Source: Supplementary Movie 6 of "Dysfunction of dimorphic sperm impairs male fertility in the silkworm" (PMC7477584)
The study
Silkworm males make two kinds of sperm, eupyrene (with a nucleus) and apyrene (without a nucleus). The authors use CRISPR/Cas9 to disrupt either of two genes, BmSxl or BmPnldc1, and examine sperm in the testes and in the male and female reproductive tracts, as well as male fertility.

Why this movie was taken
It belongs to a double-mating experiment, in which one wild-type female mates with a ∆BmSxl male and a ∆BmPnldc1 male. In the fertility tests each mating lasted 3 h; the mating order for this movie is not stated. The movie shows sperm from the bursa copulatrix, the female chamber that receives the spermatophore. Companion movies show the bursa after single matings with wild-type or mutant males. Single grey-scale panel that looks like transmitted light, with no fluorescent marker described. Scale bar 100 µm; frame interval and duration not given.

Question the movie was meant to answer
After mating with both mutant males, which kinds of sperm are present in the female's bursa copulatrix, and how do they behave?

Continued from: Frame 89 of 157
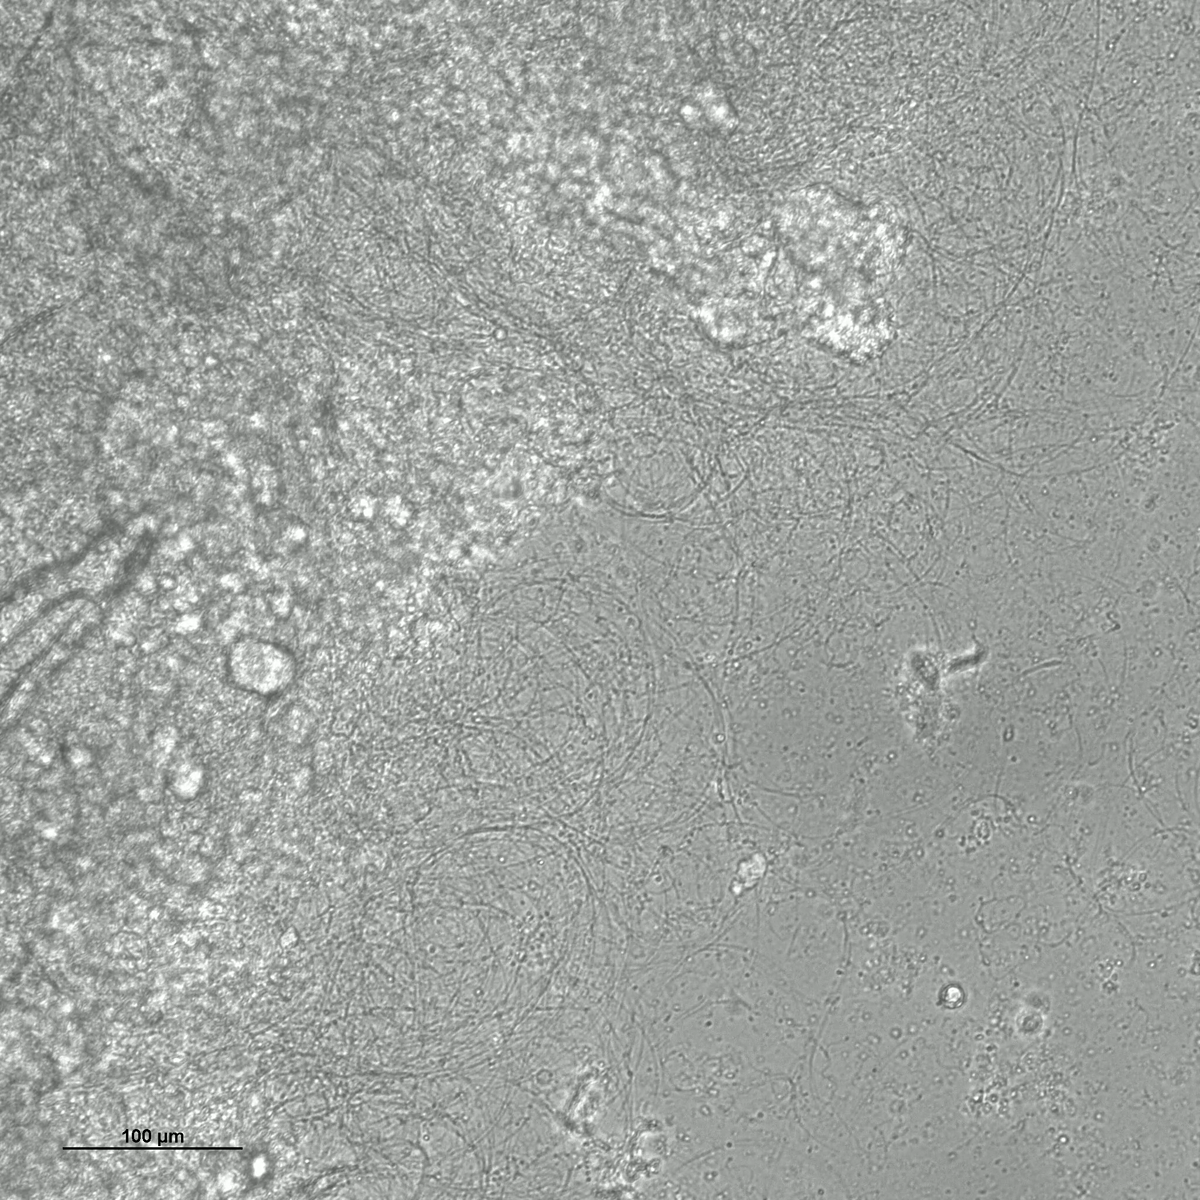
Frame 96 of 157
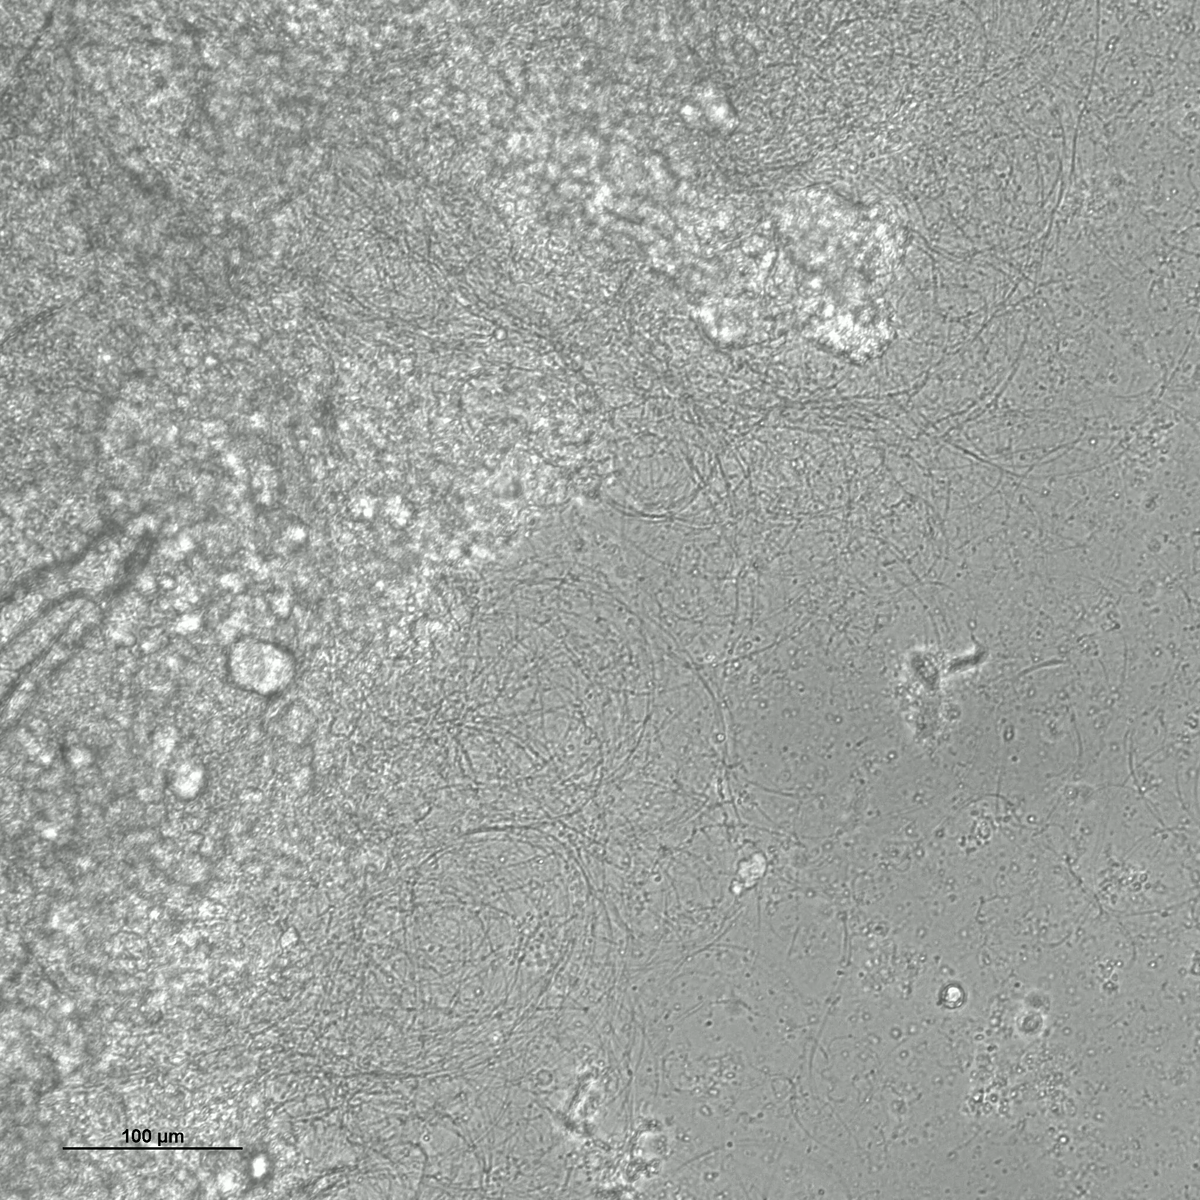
The neat alignment in the upper of the two lower whorls proves temporary. The nested arcs facing the fluid become less orderly as fine elements and crossing strands reappear among them, while the outline of the whorl and the star-like site opposite stay put. Since the outer long sperm have not moved, the order probably comes and goes because small motile sperm cover or jostle part of the framework, not because the whorl is rebuilt. In the lowest whorl the centre changes little.

Beneath the bright clump, the band and the shallow loop past its branch point keep their courses. The thicker strand between the lower whorls holds along its whole dark length; finer elements near its end shift, and those are more likely neighbours passing over it than sperm leaving it. No group advances into the fluid.

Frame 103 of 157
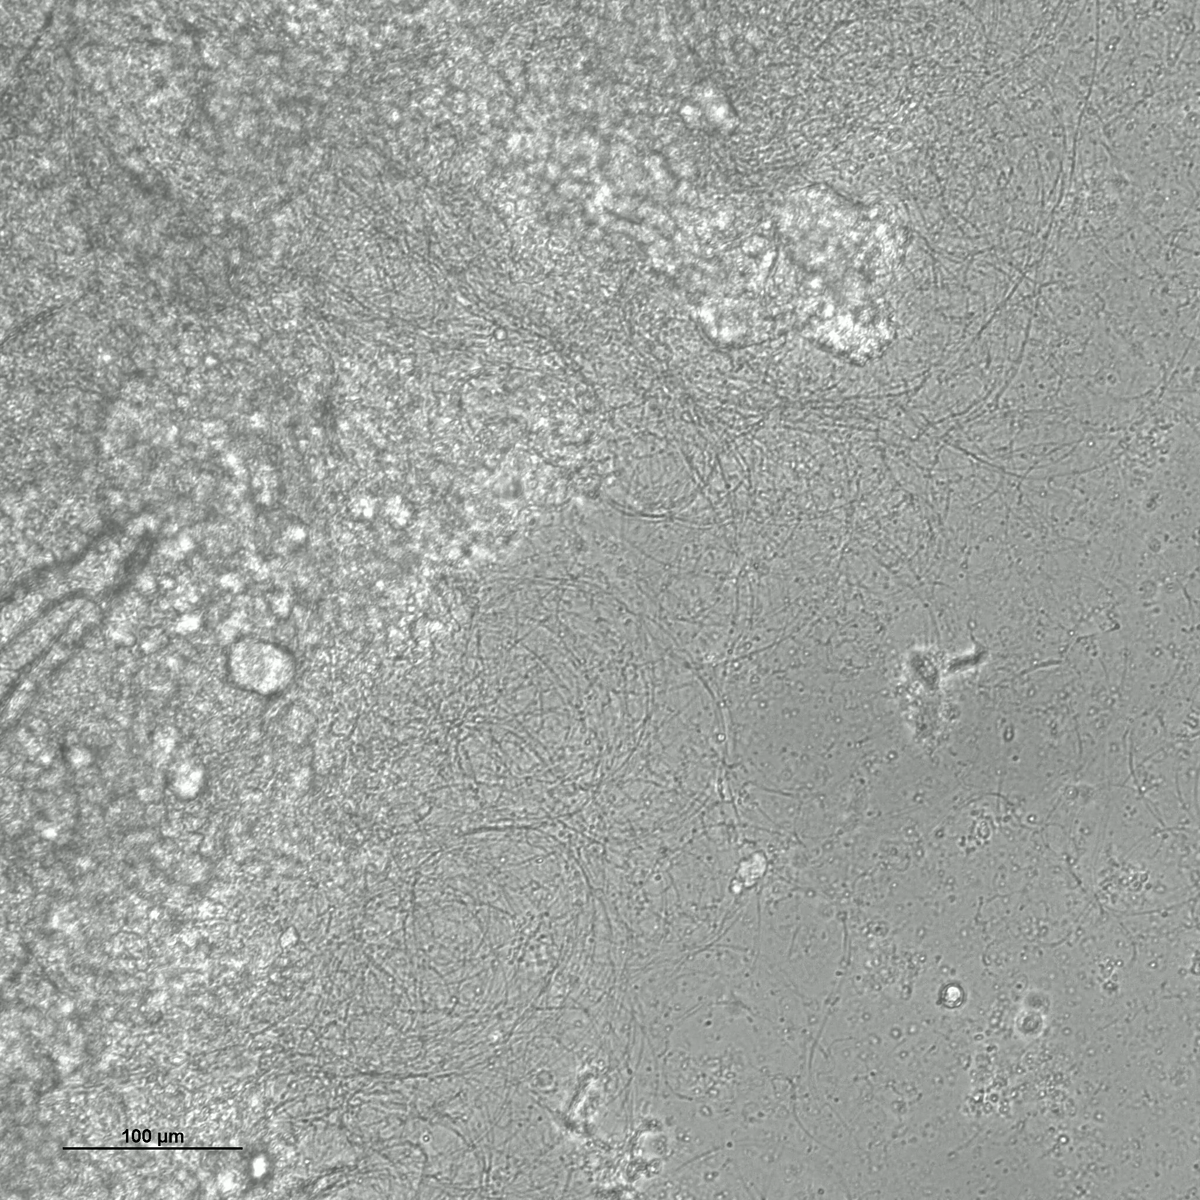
The central rings of the lowest whorl come back into view. After staying faint for some time they become clear again by the end of this interval, inside a rim that has not moved. They lie at much the same distances from the centre as the rings seen at the start of the movie. That favours the same long sperm having been covered, or slightly displaced, and then exposed again, over a new set of sperm bending into a tighter circle. Small motile sperm passing over the centre are the likely cover, though a slight depth change could add to it.

In the whorl above, the star-like site remains, and beneath the bright clump the band and its loop keep their courses. The thicker strand between the lower whorls still holds its place, with no visible bundle release or net advance.

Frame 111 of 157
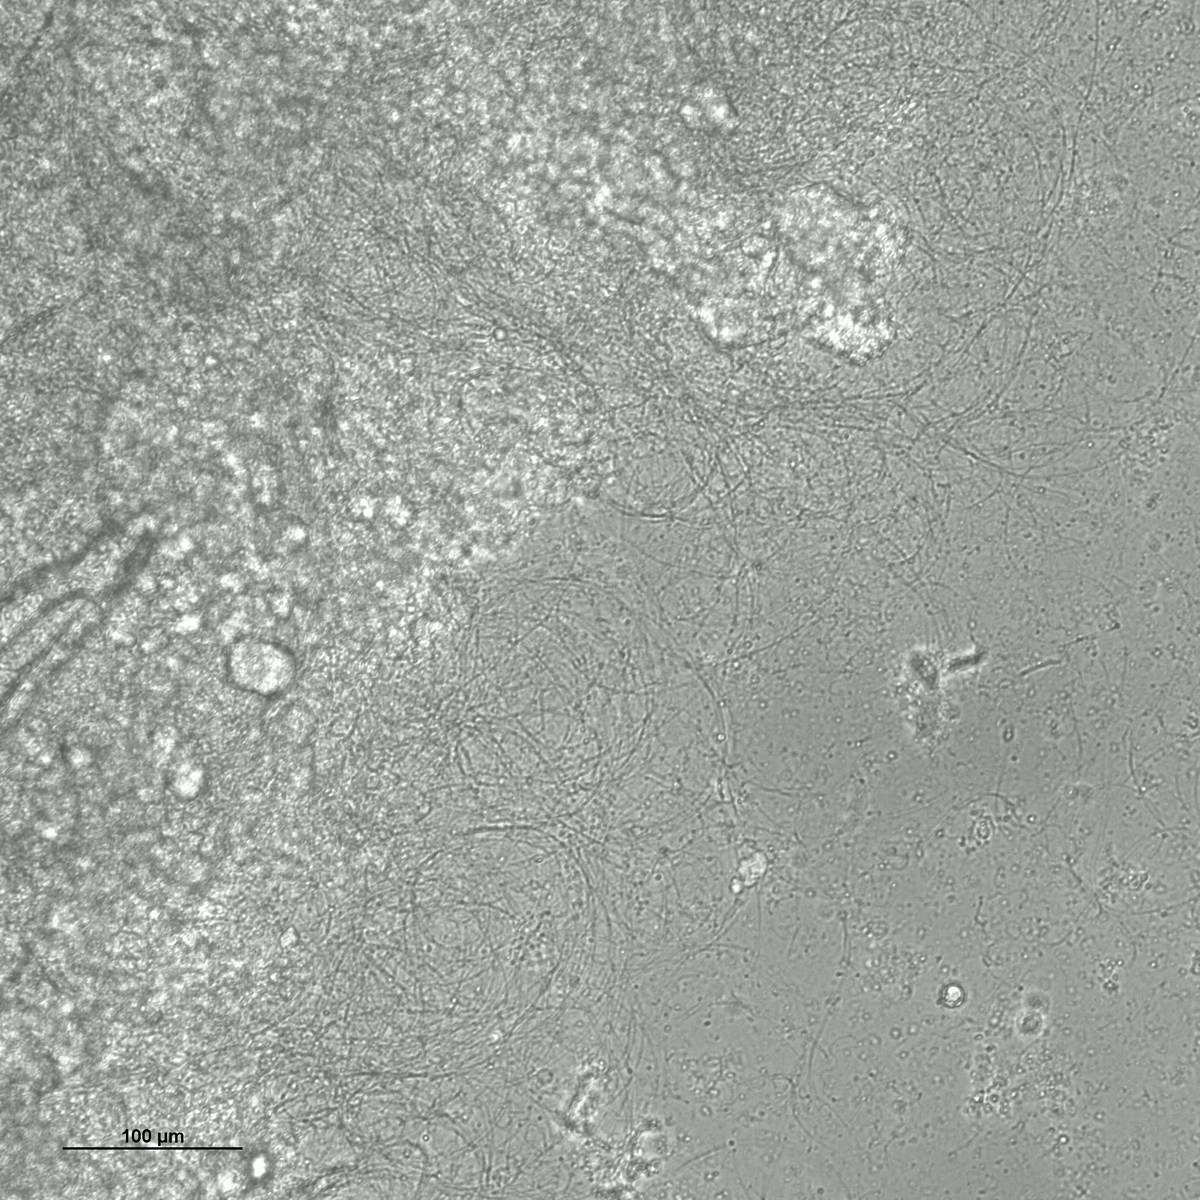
The central rings of the lowest whorl stay clear and are a little stronger, inside an unchanged rim. Small motile sperm still flicker across them, so the long sperm that form them keep their places while motion continues around and over them. In the whorl above, the star-like site holds.

Past the branch point beneath the bright clump, the long sperm keep their shallow loop, displaced by no more than about half a micrometre. Beside the debris, the short dark filament behaves differently: compared with the early frames it has slid several micrometres sideways and turned slightly, while the debris itself stays fixed. It could be a weakly moving or loosely attached sperm, or be pushed by small swimmers; I see no beat in it. The thicker strand between the lower whorls keeps its place, with no visible bundle release.

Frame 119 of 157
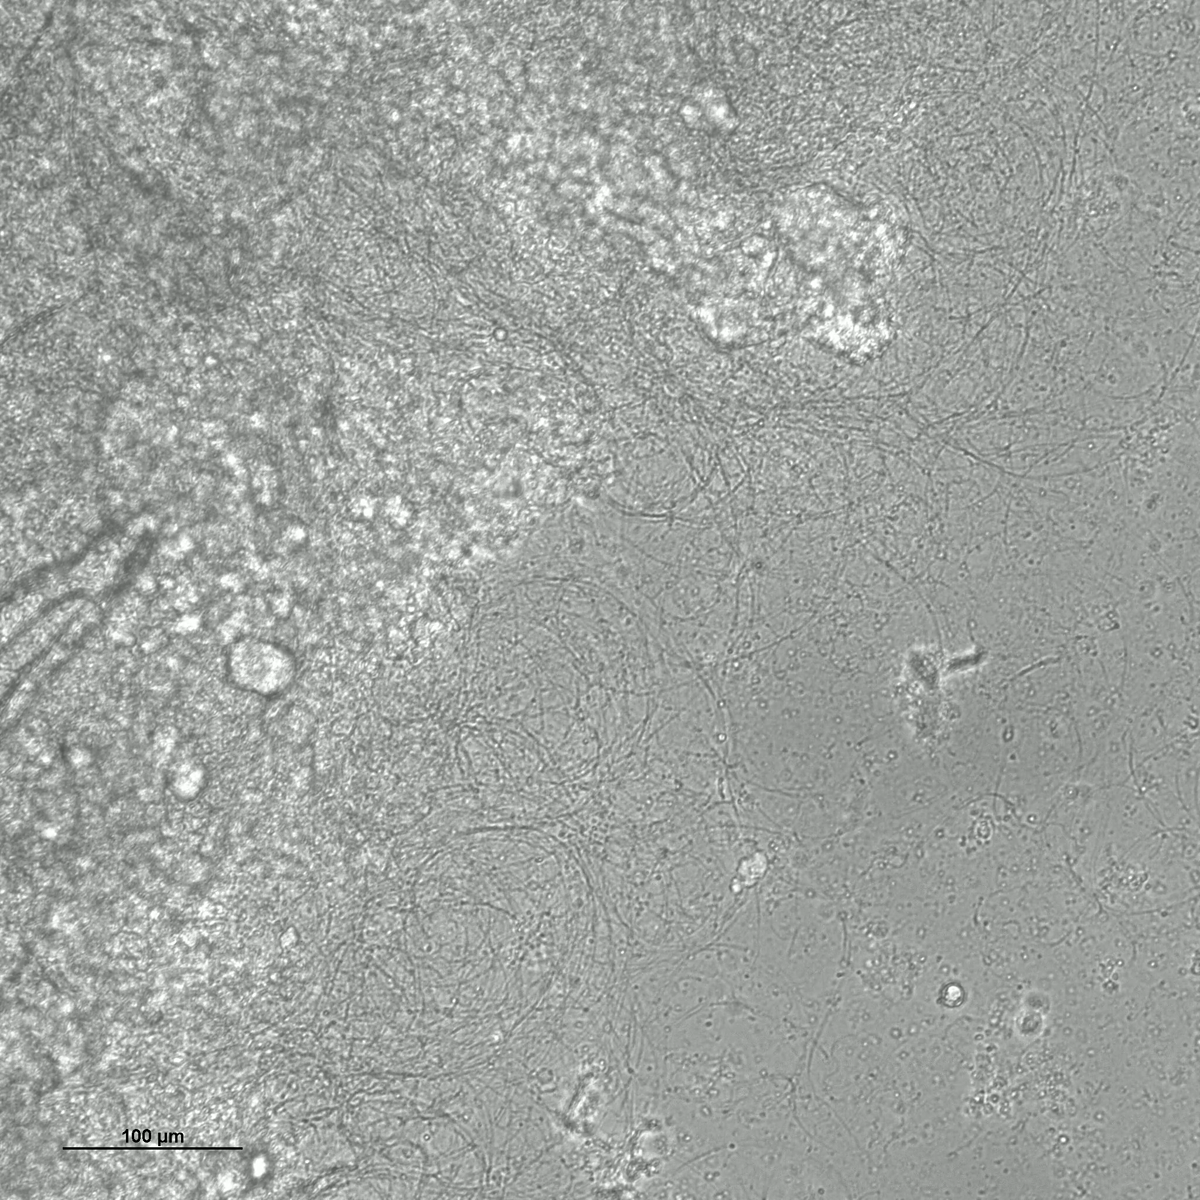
The lowest whorl keeps its rim, but its central rings, clear at the start of this interval, fade again towards the end, leaving broader curves easier to follow than the inner ones. As before, the outer long sperm do not move, so small motile sperm probably pass over the centre or jostle the inner strands; a slight depth change could contribute. The star-like site in the whorl above persists, with the same arcs sweeping out from it.

The short filament beside the debris keeps its slow sideways creep and turn. Its apparent length varies from frame to frame, which may be focus, so I would not read it as bending to and fro. The thicker strand between the whorls keeps its place. The long sperm remain a settled framework and the small ones remain active, with no visible bundle release.

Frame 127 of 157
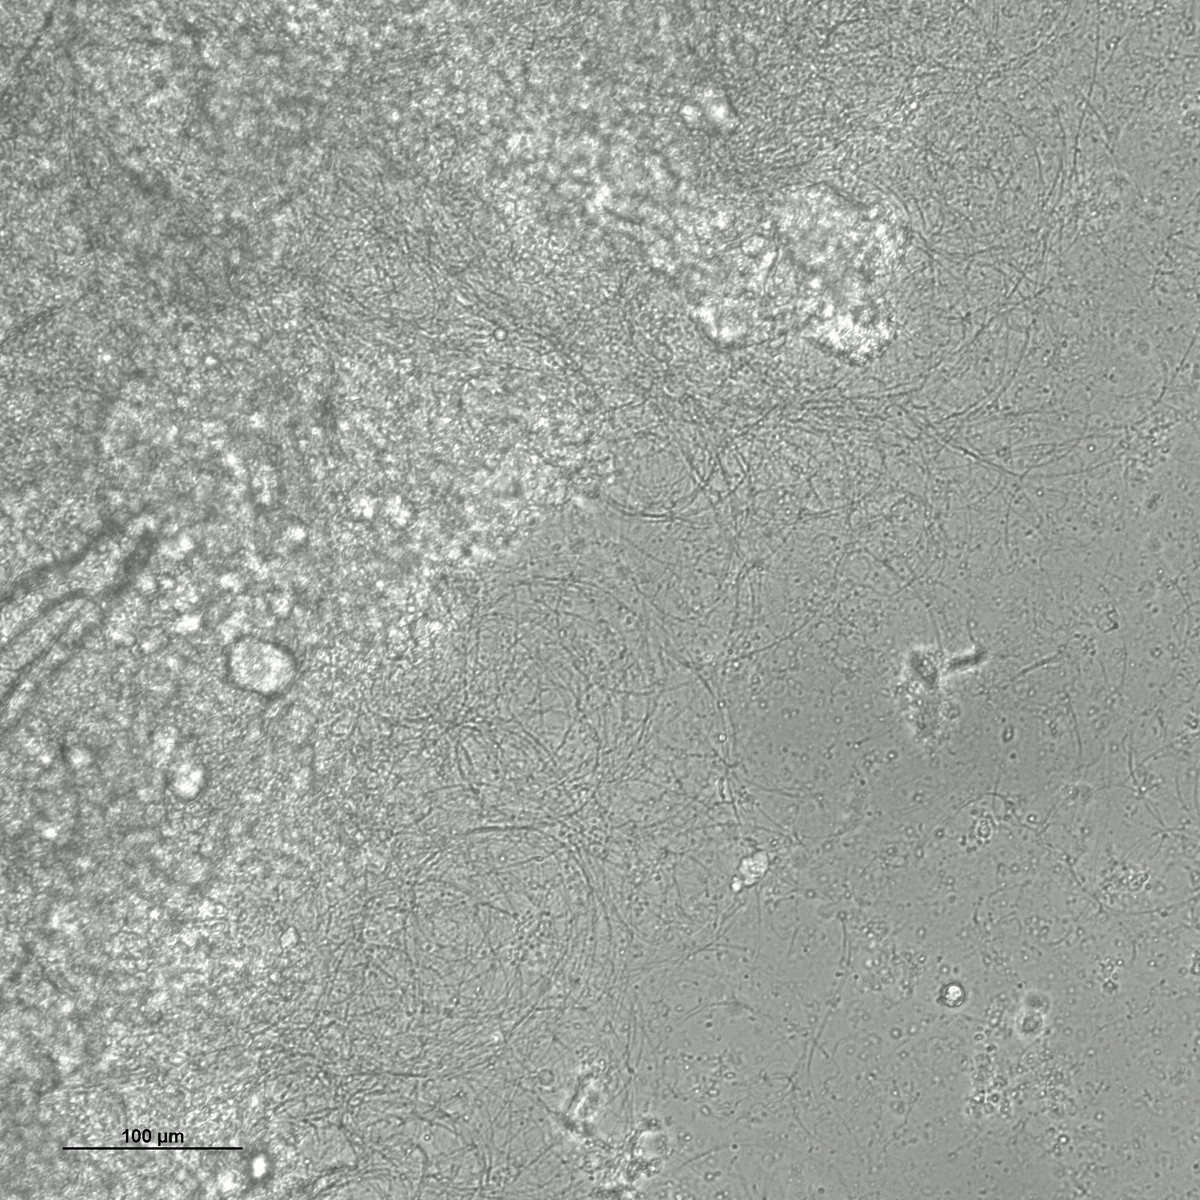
The lowest whorl shows its small central rings again, more clearly than at any time so far. They return after their brief fading at the same place and inside the same rim, which again suggests the same long sperm being covered and uncovered, or nudged and returned, by motile neighbours. Nothing in the rim indicates contraction of the whorl. The star-like site in the whorl above holds its position.

Beneath the bright clump, the small whorl keeps its curved outline and the adjoining band keeps its course. The short filament beside the debris continues to shift slowly and tilt. The thicker strand between the lower whorls shows no release, and no group advances into the fluid, so the small sperm are still moving within the network without emptying it.

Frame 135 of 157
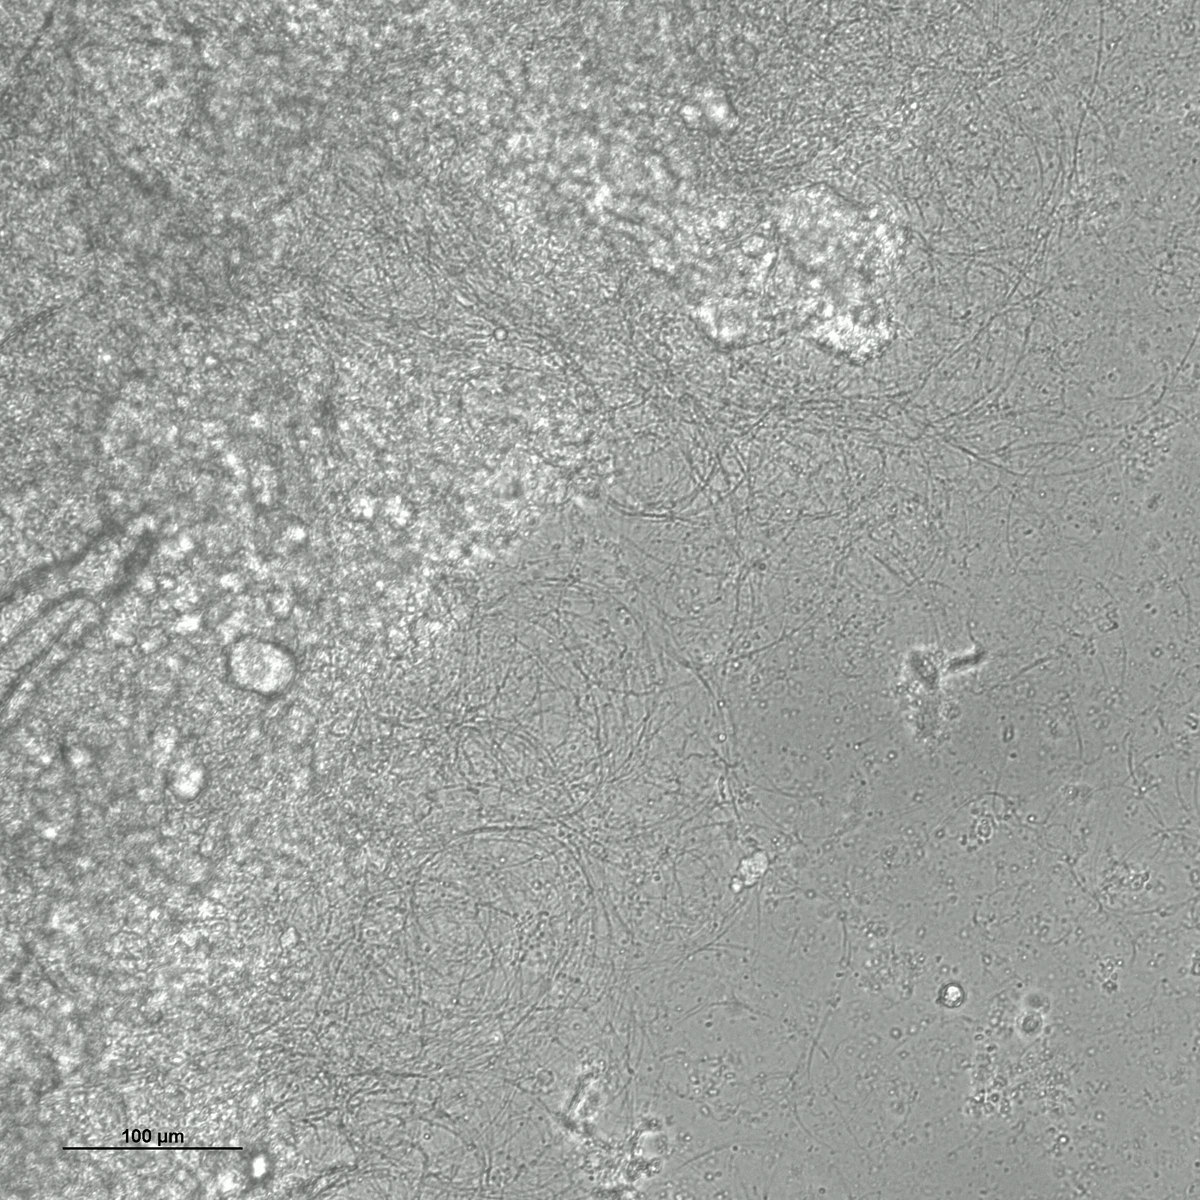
The long sperm in the band beneath the bright clump keep their alignment. Their line, the branch point and the shallow loop beyond it hold, and the strands are as distinct at the end as at the start, while finer elements move across them. The band is therefore a lasting association of quiet long sperm, loosely side by side, with small motile sperm around it; it is too branched and loose to call an intact bundle. The clump and the small whorl next to it stay in place, which argues against flow.

In the lowest whorl, the central rings lose some of their recent clarity within an unchanged rim. The star-like site above still holds, and so does the thicker strand. The short filament beside the debris keeps creeping. No sperm group advances into the fluid.

